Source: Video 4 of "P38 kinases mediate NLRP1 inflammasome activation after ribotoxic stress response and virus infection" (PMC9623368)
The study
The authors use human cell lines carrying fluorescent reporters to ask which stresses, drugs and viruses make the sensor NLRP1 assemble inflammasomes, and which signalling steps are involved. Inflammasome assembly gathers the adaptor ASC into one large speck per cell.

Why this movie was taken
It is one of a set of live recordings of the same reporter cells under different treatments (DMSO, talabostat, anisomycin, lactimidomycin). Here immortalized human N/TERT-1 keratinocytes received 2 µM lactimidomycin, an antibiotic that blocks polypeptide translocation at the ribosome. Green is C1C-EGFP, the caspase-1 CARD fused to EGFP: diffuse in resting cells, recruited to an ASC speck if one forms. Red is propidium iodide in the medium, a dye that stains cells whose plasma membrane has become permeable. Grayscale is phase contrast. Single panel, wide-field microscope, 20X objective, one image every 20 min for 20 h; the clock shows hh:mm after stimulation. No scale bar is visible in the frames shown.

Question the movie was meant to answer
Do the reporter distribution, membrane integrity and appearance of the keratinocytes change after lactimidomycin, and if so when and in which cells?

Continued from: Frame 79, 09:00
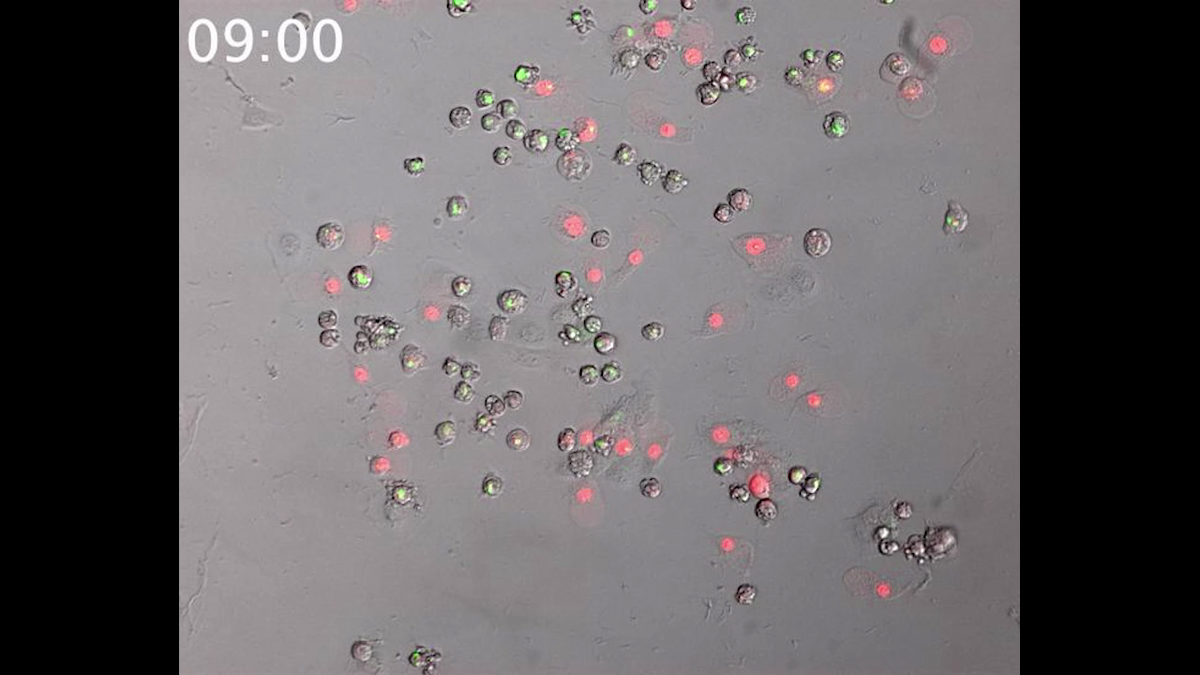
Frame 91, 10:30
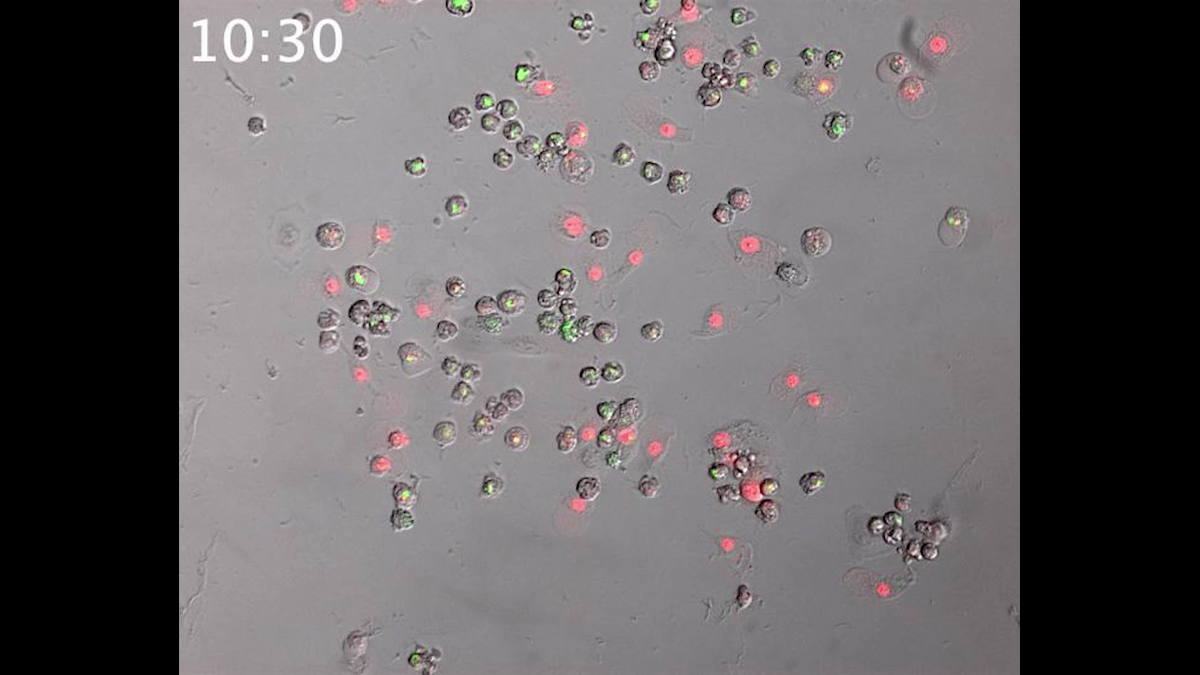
The keratinocyte sheet is nearly gone, and over this interval no cell clearly joins the strongly propidium iodide-positive group. Contraction claims most remaining holdouts. The slender spread cell at the upper left margin shrinks from about 09:40 and is a small sphere by 10:30, so its earlier motility did not mean escape. The flat cell beside a lysed cell right of mid-sheet draws up from about 10:00, and one of two flat mid-sheet neighbours rounds while the other stays spread. In the lower mid-sheet, a granular reporter region gathers into rounded, EGFP-bearing bodies.

Some already contracted cells instead inflate. The cell near the right margin becomes a smooth balloon with C1C-EGFP points by 09:30 and still excludes strong dye an hour later; a focus-bearing sphere left of mid-sheet also balloons. Swelling is thus separable from prompt dye entry. Volume control or cortical tension is probably failing with few dye-permeable pores, perhaps because caspase-3, if active, inactivates gasdermin D.

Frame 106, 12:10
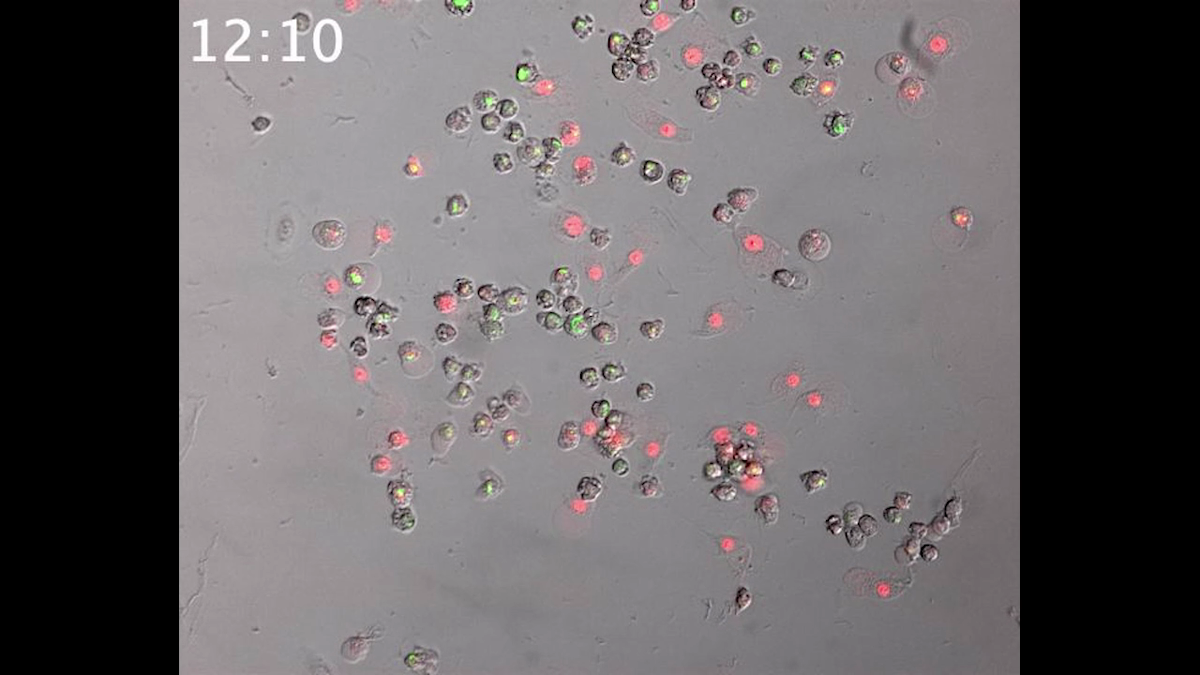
Membrane failure resumes, mostly among already contracted or swollen keratinocytes, while the last clearly flat mid-sheet cell gives way. About six cells newly take up propidium iodide. A ballooned cell in the upper sheet stains by about 10:40 to 11:00, as do a focus-bearing sphere to its left and one plain sphere near the left edge; a swollen focus-bearing sphere in the lower left collapses and stains by 12:10. The swollen right-margin cell also stains by 11:00, about 90 min after ballooning, so its swelling preceded rupture by a long delay. Its C1C-EGFP point persists. This fits slow pyroptosis or secondary necrosis, though a balloon left of mid-sheet still excludes strong dye.

One death is different. A granular, still spread cell above the cluster of lysed cells in the lower sheet stains from 10:50 and throws out a large dye-tinted balloon by 11:00 without first rounding. It has the form of the first lyses, so the pyroptosis-like route is still open nearly 11 h after the drug.

The flat mid-sheet cell retracts between about 11:20 and 11:50 and draws in beside reporter-bearing spheres. Granular spread material around lysed neighbours also contracts into blebbing masses. Several older propidium iodide-positive nuclei lie within these masses or shift, probably dragged by contracting neighbours, so not every relocated signal is a new lysis.

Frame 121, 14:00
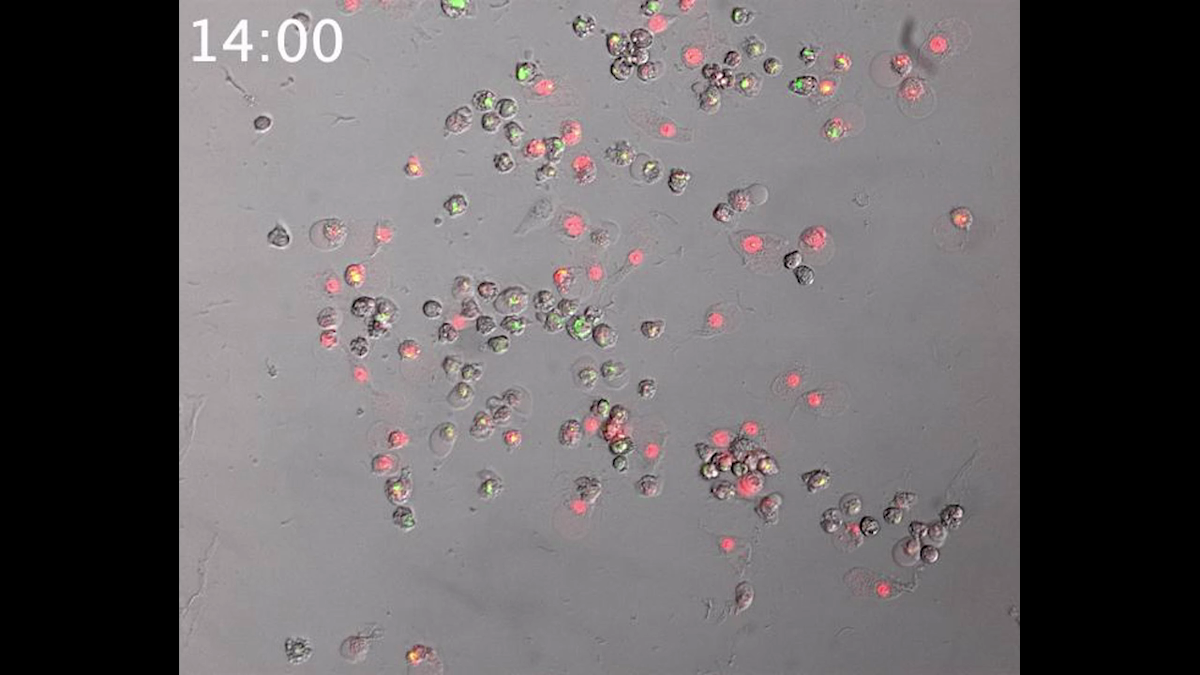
Secondary membrane failure now dominates, as contracted keratinocytes lose volume control and then their permeability barrier. About eight cells newly take up propidium iodide, the largest late burst so far, and nearly all had already rounded or swollen. Two focus-bearing balloons left of mid-sheet and the smooth sphere right of mid-sheet have filled. A mid-sheet cell with a C1C-EGFP focus balloons and stains by 12:50, keeping its focus. Near the upper right, a blebbing reporter cell becomes smooth and swollen by about 13:20, then stains. This resembles secondary necrosis, perhaps through caspase-3-cleaved gasdermin E, but slow gasdermin D pores or ATP loss could produce the same end. Several other blebbing cells also inflate yet still exclude strong dye.

Contraction catches a flat cell at the left margin by 12:50, and a refractile oval body right of mid-sheet resolves into two compact spheres. One faint, granular cell in the upper mid-sheet instead elongates by 14:00, so it may still be alive.

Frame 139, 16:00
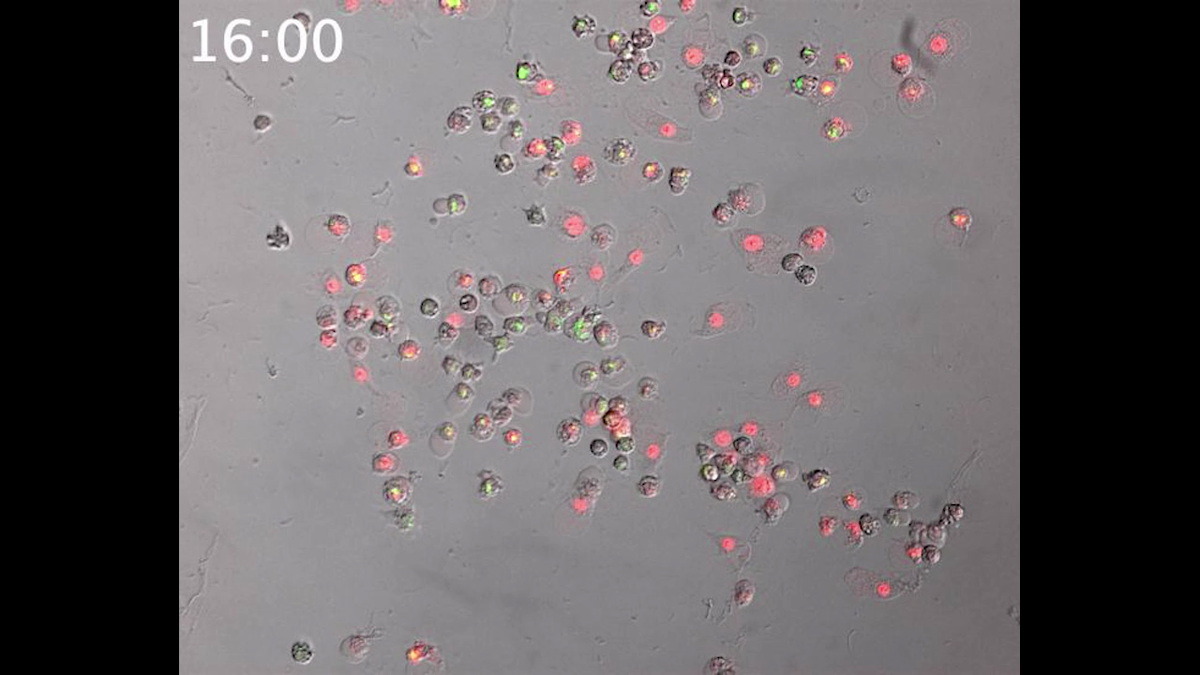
Secondary membrane failure continues among contracted and swollen keratinocytes, with about eight newly taking up strong propidium iodide. In the lower-right cluster, three bodies fail in turn, each with a clear swelling first: a focus-bearing sphere with a smooth halo stains by about 14:40 to 14:50, the largest balloon loses its clear outer membrane and fills by 15:10, and a coarse sphere puts out one clear bleb at 15:00 and fills by about 15:30. A focus-bearing cell in the upper mid-sheet loses its balloon and stains, keeping its C1C-EGFP point. A bright reporter cell at the upper edge and a weakly stained balloon at the left also fill. Barrier loss with and without a visible focus fits a shared late step, probably ATP depletion or gasdermin E, neither of which is measured.

The elongated upper mid-sheet cell contracts abruptly between 14:20 and 14:40 and remains dye-excluding, so its shape change was only a late delay. A blebbing focus-bearing cell left of mid-sheet grows one large clear bleb by 15:00, suggesting its cortex is giving way locally before the membrane opens. The paired compact spheres right of mid-sheet still exclude dye, so post-contraction survival of the barrier varies by hours.

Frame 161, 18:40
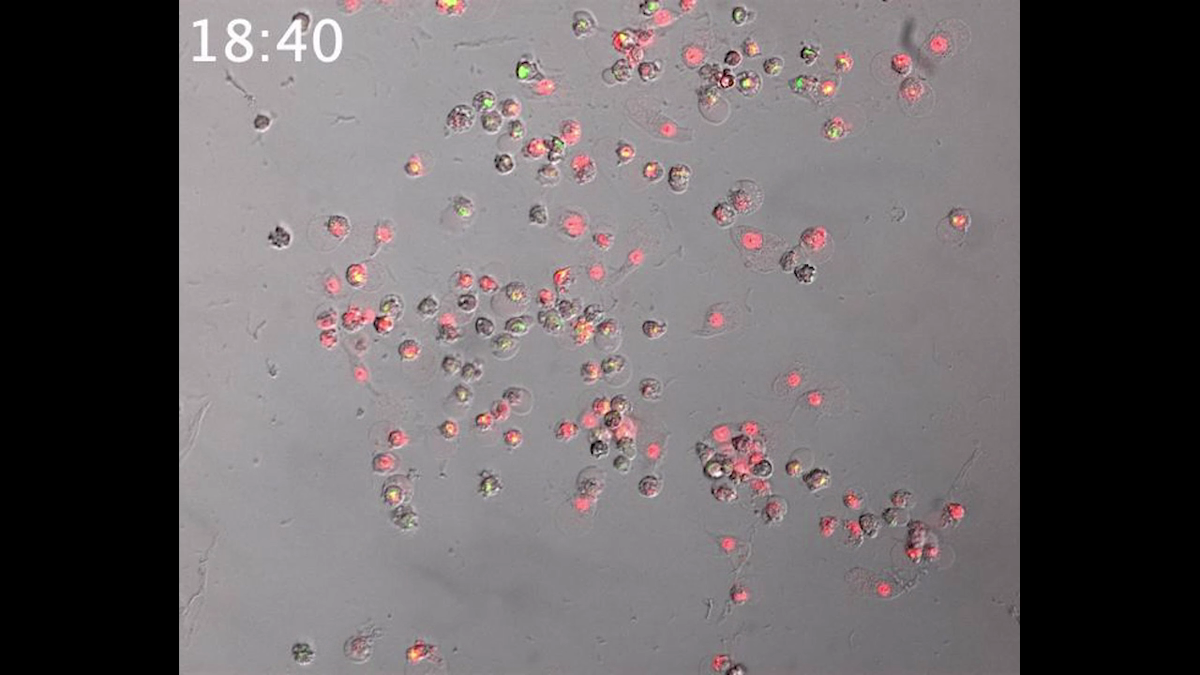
Secondary membrane failure peaks in this interval, as the keratinocytes that died by contraction lose their barrier hours later. More than a dozen newly take up strong propidium iodide, the largest late burst so far, and they are spread across clusters and isolated cells, with and without a C1C-EGFP focus. This favours each cell running out of ATP or reaching a late pore-forming step over death spreading from neighbours.

Two focus-bearing balloons, in the lower mid-sheet and to its left, lose their clear outer membrane as they stain, leaving compact remnants with the focus retained; swelling has probably ended in rupture. A bright mid-sheet reporter mass stains by 16:50 and loses much of its broader EGFP signal, probably because unassembled reporter leaks out while aggregated reporter stays.

Other cells are still at the earlier step. The cell left of mid-sheet with one large bleb becomes a rounded balloon by about 16:30, yet excludes strong dye at 18:40. The paired spheres right of mid-sheet also still exclude it.

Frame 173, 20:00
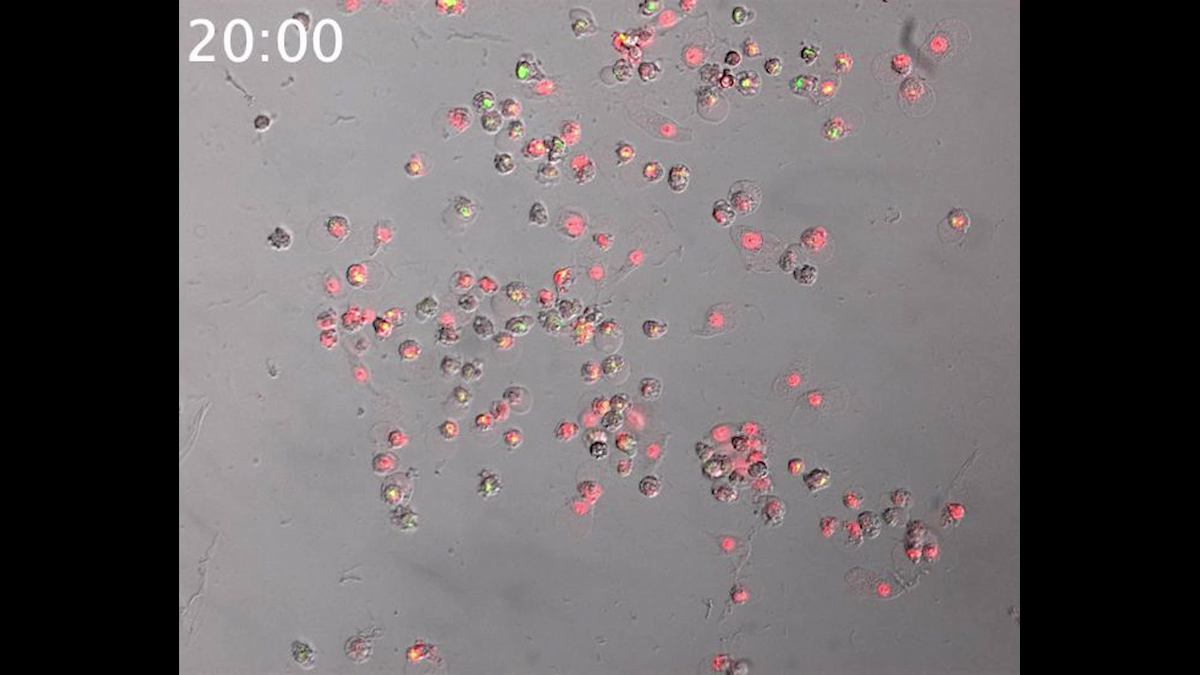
The keratinocytes end the recording still in secondary membrane failure, with about six or seven newly taking up strong propidium iodide, fewer than in the preceding, longer interval. A swollen cell at the left of mid-sheet collapses by about 19:00 and then stains. A focus-bearing balloon in mid-sheet loses its clear outer membrane as it stains by 19:30, keeping its C1C-EGFP point. Both fit osmotic swelling ending in rupture around a stable CARD assembly. A coarse sphere in the upper sheet instead stains by 19:20 with a clear balloon still beside it, so dye entry does not require the balloon to collapse.

The focus-bearing balloon left of mid-sheet and the paired spheres still exclude strong dye, so a focus does not set a fixed time to lysis. No clearly healthy spread cell remains. Lactimidomycin exposure was followed by inflammasome-like foci, early lysis and widespread contraction; which deaths required NLRP1 or caspases cannot be judged here.

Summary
Keratinocytes use NLRP1 as a cytosolic alarm. From other work, ribosome stress can activate it through ZAKα and p38 (PMC10465324), leading to an ASC speck, caspase-1 recruitment and gasdermin D pores. At 00:00 nearly all cells were spread, dye-excluding and, where visible, diffuse for C1C-EGFP, and two cells completed division within the first 50 min. One cell admitted propidium iodide at 01:10; others followed, ballooning while still attached. Compact C1C-EGFP foci appeared by 02:30 and spread by 03:50, in some cells before lysis.

A second fate began in one cell at 02:30, recruited others from 03:20 and soon dominated: cells retracted, rounded and blebbed while excluding dye, reaching more than forty by 05:40, with a similar number still spread. This resembles apoptosis, driven probably by caspases, with or without ASC involvement. The sheet was nearly gone by 10:30, although one spread cell still lysed by ballooning at about 11:00. Many contracted cells later swelled and lost their membrane barrier, at the highest rate between 16:00 and 18:40, resembling secondary necrosis. By 20:00 no clearly healthy spread cell remained, though some dead-looking spheres still excluded dye.

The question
The movie answers the descriptive question clearly: all three features change. Membrane permeability rises first, from 01:10, in scattered spread cells; by 02:30 C1C-EGFP foci appear in a subset of reporter cells and the first cell rounds and blebs, a change that reaches almost every remaining cell. The 00:00 and 05:40 frames show the change best, with 14:00 and 20:00 showing delayed dye entry in contracted cells. In the matching DMSO recording most cells stay spread for 20 h with no rise in dye-positive nuclei, so the drug rather than the imaging causes this. Anisomycin, another ribosome inhibitor, gives the same early lysis, later contraction and late dye entry.

It answers only partly whether inflammasomes cause the deaths. Foci precede dye entry in some cells, but many early lysing cells show no resolved focus, and many focus-bearing cells contract instead. ASC, caspases and gasdermins are not imaged, and none of these recordings uses NLRP1-deficient cells.

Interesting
First, many bright, focus-bearing cells contract and exclude dye for hours, whereas only about five of the 24 cells that lysed by 06:30 showed a focus. The reporter's CARD may compete with caspase-1 and divert ASC toward caspase-8. Alternatively, contraction may be a separate program: after UVB, N/TERT-1 cells balloon early through p38 and NLRP1, then die by a slower JNK-dependent apoptosis that needs ZAKα but not NLRP1 (PMC11671030), much like the order here. The pattern is fairly clear, the cause uncertain, and weak reporter may hide foci. Sorting cells by reporter level, using an ASC reporter without a CARD competitor, deleting NLRP1, and inhibiting JNK, caspase-1 or caspase-8 would separate these ideas.

Second, swelling and dye entry separate in time: the right-margin cell ballooned about 90 min before staining, and some balloons lasted much longer. Ion balance or cortical tension may fail before large pores open. The late failures showed no tendency to hit close neighbours together, which favours a timer inside each cell. I am confident of the delay, not its cause. Osmotic protectants, ATP sensors and gasdermin D or E knockouts would help.

Third, foci often persist after rupture, even where diffuse signal fades. The CARD assembly probably outlasts the cell and could act on neighbours, though no spread from cell to cell was established. Probing remnants for ASC and caspase-1 activity, then adding them to fresh cells, would test this.

